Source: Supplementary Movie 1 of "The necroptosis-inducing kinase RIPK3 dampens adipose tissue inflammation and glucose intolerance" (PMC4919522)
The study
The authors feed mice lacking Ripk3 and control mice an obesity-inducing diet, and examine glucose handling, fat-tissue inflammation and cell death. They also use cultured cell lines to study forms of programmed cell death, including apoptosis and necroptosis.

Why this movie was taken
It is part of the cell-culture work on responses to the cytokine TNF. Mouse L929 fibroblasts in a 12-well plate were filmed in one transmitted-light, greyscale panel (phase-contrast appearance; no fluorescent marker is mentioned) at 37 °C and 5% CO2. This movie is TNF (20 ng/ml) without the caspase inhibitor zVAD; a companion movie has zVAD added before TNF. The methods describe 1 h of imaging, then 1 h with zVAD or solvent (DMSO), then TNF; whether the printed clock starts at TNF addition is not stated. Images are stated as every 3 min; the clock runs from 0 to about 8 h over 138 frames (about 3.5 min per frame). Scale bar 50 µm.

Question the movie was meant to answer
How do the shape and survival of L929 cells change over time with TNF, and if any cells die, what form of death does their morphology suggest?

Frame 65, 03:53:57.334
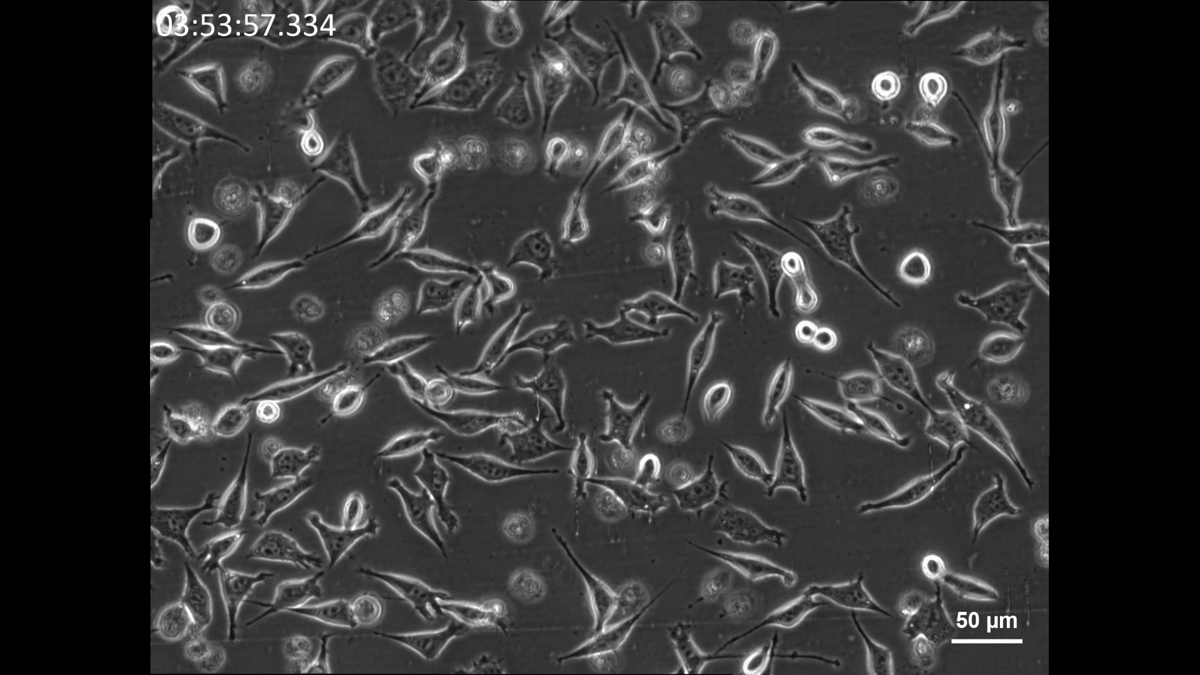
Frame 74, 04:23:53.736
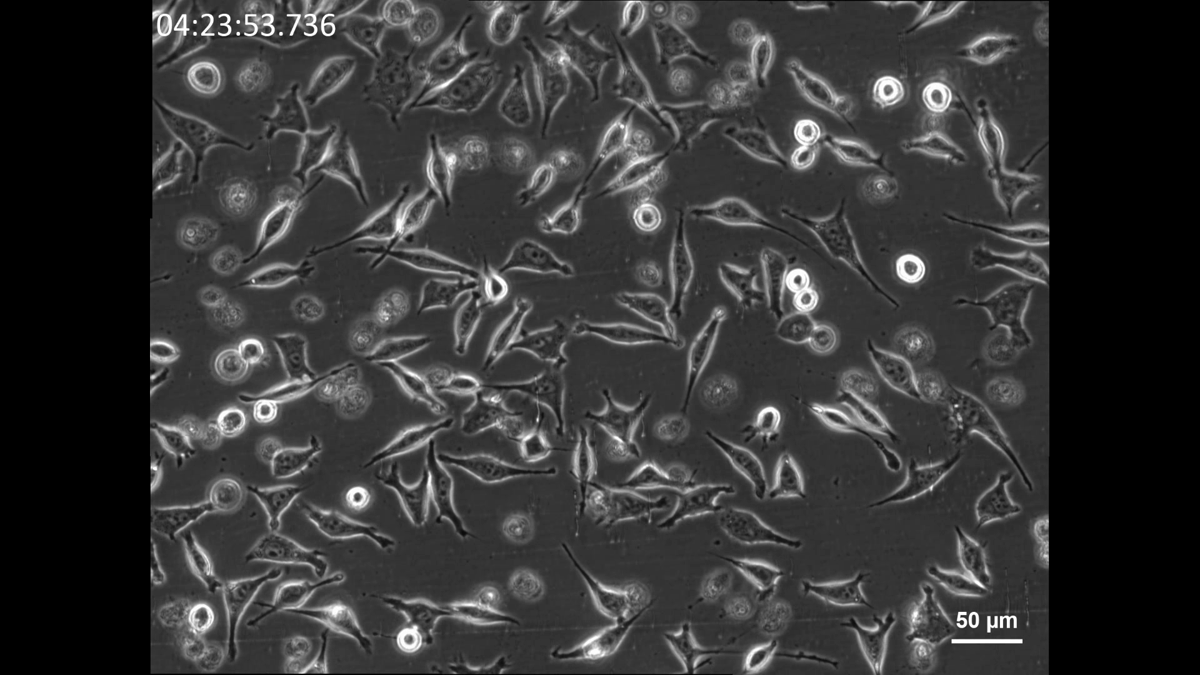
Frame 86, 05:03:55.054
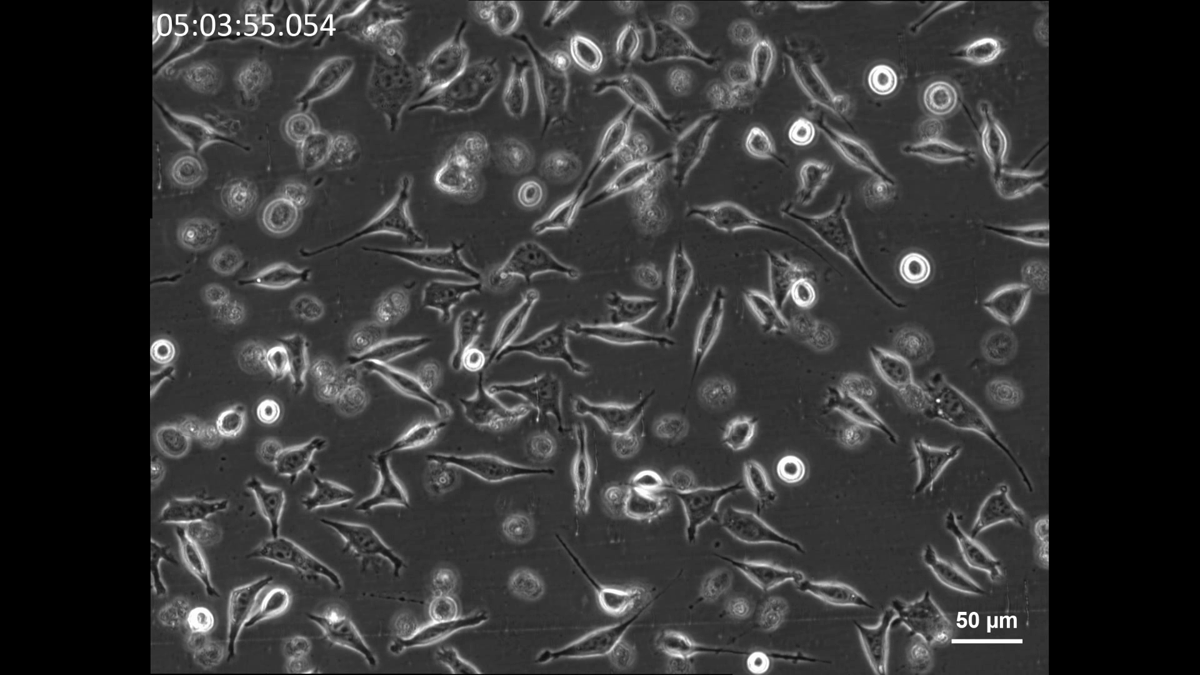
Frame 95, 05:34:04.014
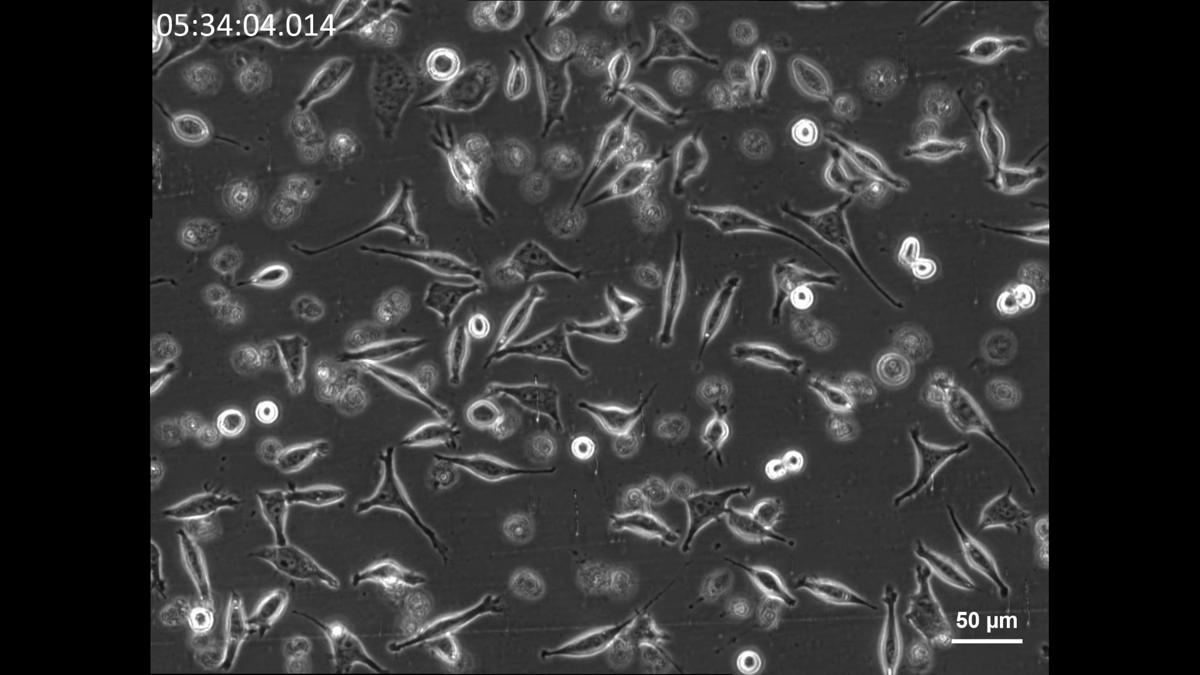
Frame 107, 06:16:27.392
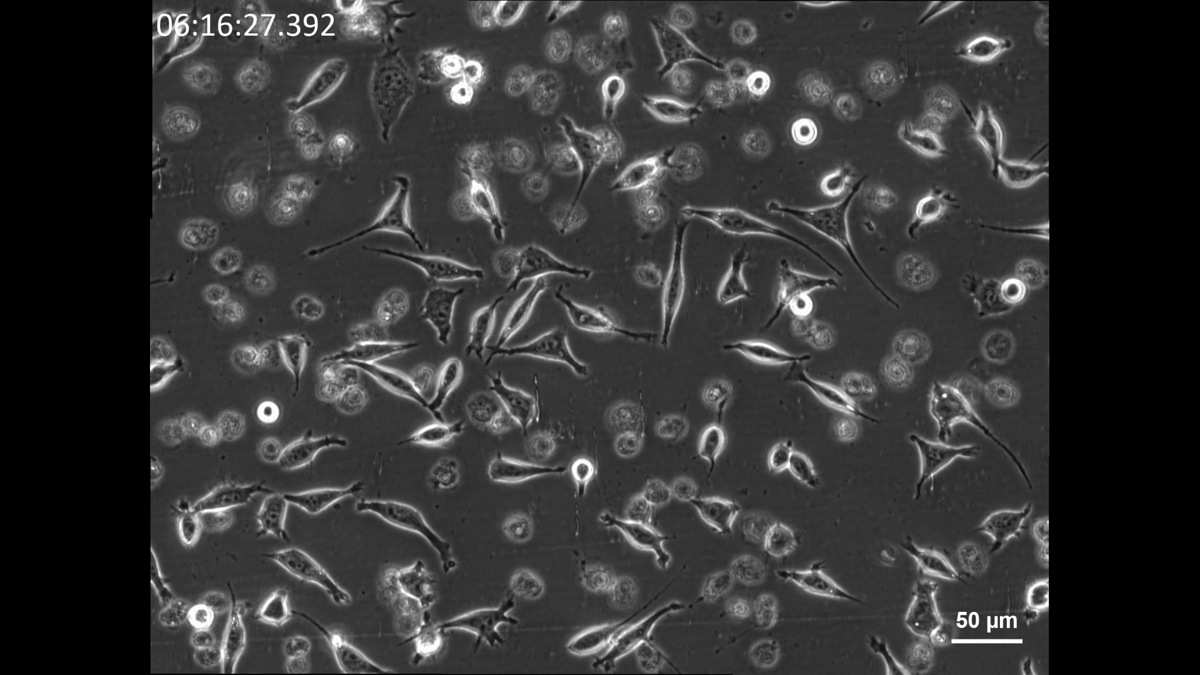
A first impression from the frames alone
A few cells stay round, compact and refractile for hours without dividing, spreading or lysing. Seen: one upper-right cell rounds by about 4:07 and appears as the same small, bright, sharply outlined ring in every later sheet to 7:59. The bright dumbbell member right of centre does the same from about 3:50. A long-bright cell at left and round cells at upper right also held for hours, then lost contrast within minutes. Known: fibroblast mitotic rounding usually lasts about an hour or less, and most deaths here go from retraction to ghost in 7-14 min, so these cells fit neither. Inference: this may be a third, metastable state: mitotic arrest, a detached cell, a shrunken apoptotic cell that has not yet lysed, or a necroptotic cell held short of rupture by membrane repair. Their apparently small size keeps a minority apoptotic fate open, which the notes' single lytic reading leaves out.

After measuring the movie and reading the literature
Some rounded cells wait hours before bursting
In TNF-treated mouse fibroblasts, six tracked cells in one film stayed round and bright without dividing for roughly 2.7 to 4 hours; three of them then burst like the other cells and three outlasted the film, so a separate cell state is not shown.

The tests that would decide this cannot be run here: there is no untreated movie and no DNA, annexin, PI, caspase or MLKL signal. What follows is shape and time only.

L929 fibroblasts given TNF mostly retract and become pale ghosts. The first reader saw a few that stay round and bright for hours. At full frame rate, four of the five named cells are each one continuous cell. The upper-right cell rounds from a spindle and is present in 69 of 72 frames to the end, about 4 h. The left cell lasts about 2.7 h and is a ghost one frame later. The upper-right pair lasts about 3.6 h and lyses. The fifth is a swap: the bright dumbbell member lyses at frames 81-82 and its neighbour survives. With one unlisted cell, six non-dividing cells last at least 2.7 h: three lyse, three are unresolved. The first reader was right that the lysing three fit neither ordinary mitosis nor the fast deaths.

A separate state is not shown. Of 22 cells round for at least 17 frames, I read seven as lysing, seven as intact at the end, three as elongating again, one as dividing and four as unclear. Half are therefore undecided. Two cells already round in frame 1 stayed so for 28 and 34 frames or more and then elongated. With zVAD, two clearly round non-dividing cells last about 2 h before lysing, which argues against apoptosis as the general cause.

Several results go against the mixture reading. The TNF dwell tail is heavier than one exponential, about 10% beyond 57 frames against about 3% expected. None of 27 zVAD dwells passes 37 frames. One long-round cell blebs, and the upper-right cell looks textured for some frames. One radius measure put several long-lived cells among the smallest, although the outer radius of the upper-right cell is average. zVAD alone kills most L929 cells in Supplementary Fig. 7, so the second movie is a weak control.

I put the mixture at about 60%: variable waiting before lysis, plus dividing and reversibly rounded cells. Repair-delayed necroptosis and mitotic arrest remain open at about 12% each.

The source paper says only that death looked necroptotic, and its one L929 figure has no time course. The nearest paper, PMC6203740, shows uneven single-cell necroptotic timing in L929 after rupture, and PMC5501695 shows an intact stage before rupture. What is left as new is a small descriptive count from one field.

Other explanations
1. Mitotic arrest or prolonged mitosis (about 12% as main cause). For: 1 of 22 long-round TNF cells, (915,267), divides about 1.5 h or more after rounding, and 1 of 6 in zVAD; TNF-treated L929 stop at G2 or mitosis after about 20-24 h (PMC1968497). Against: no division in the 6 cells lasting >=2.7 h; the published block is much later. Untested: no DNA marker; arrest without division cannot be excluded.
2. Apoptotic cell not yet lysed (about 6%). For: 1 of 22, (422,641), blebs, and A has a textured, irregular interior around f72-78. Against: no fragmentation seen in A, B or C; C and the pair end as swollen ghosts; about 2 h dwells in 2 zVAD cells; the fragmented insets in Supplementary Fig. 7 look different. Untested: no caspase readout.
3. Necroptotic cell held by membrane repair, i.e. the true third state (about 12%). For: heavier dwell tail, 3 of 6 longest cells end by lysis, known ESCRT effect in L929 and annexin-positive, PI-negative stage. Against: 3 of 22 cells elongate again without needing this; nothing here reports MLKL or annexin. Untested.
4. Successive cells at one position: rejected for 4 of 5 named cells, true for 1 of 5.
5. Focus or display artefact (under 2%): focus changes lie mainly at f9-22 and neighbours change independently.
The remainder, about 8%, is other or unknown.

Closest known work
Nearest: PMC6203740 (opened, passages read): L929 with TNF+zVAD, single cells; HMGB1 release lasts about 7 or about 109 min, and CHMP4B knockdown abolishes the long mode. Same: L929, single-cell heterogeneity. Differs: times release after rupture, not rounding before lysis.
PMC5501695 (opened, passages read): annexin-positive, PI-negative intact stage before permeabilisation, L929 included. Differs: fluorescence, SMAC mimetic, no hours-long refractile tracking in the passages read.
PMC1968497 (opened, passages): G2/mitosis block in TNF-treated L929 at 20-28 h.
PMC5085711 (opened, passages): TNF-treated L929 swell without nuclear fragmentation; zVAD speeds this to within 3 h.
PMC6994697 (opened, passages): label-free lytic versus apoptotic death in other lines.
PMC6375735 (opened, passages): RIPK1/caspase-8 complexes in mitosis.
PMC10928192 (not opened; abstract opening): heterogeneous single-cell TNF responses.
Left as new: only the descriptive record that, in one TNF field, 6 tracked non-dividing L929 cells stayed round and refractile about 2.7-4 h, 3 then lysing.

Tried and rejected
- Small size as a class: ring-peak radius suggested it; outer half-maximum radius did not hold it up for A. B and C remain slightly below the median.
- 'No separate state': my earlier wording was too strong; narrowed to 'not shown', because 11 of 22 fates are unresolved or unclear and the dwell tail is heavier than exponential.
- Rejecting the reader's 'fit neither': withdrawn for C and the upper-right pair; it fails only for cells that divided or elongated.
- Dumbbell identity: rejected frame by frame.
- Reading the zVAD difference as a caspase effect: not relied on.
- Tracks of ghosts and the printed clock: discarded.
- Not settled: whether TNF is already present at clock zero.

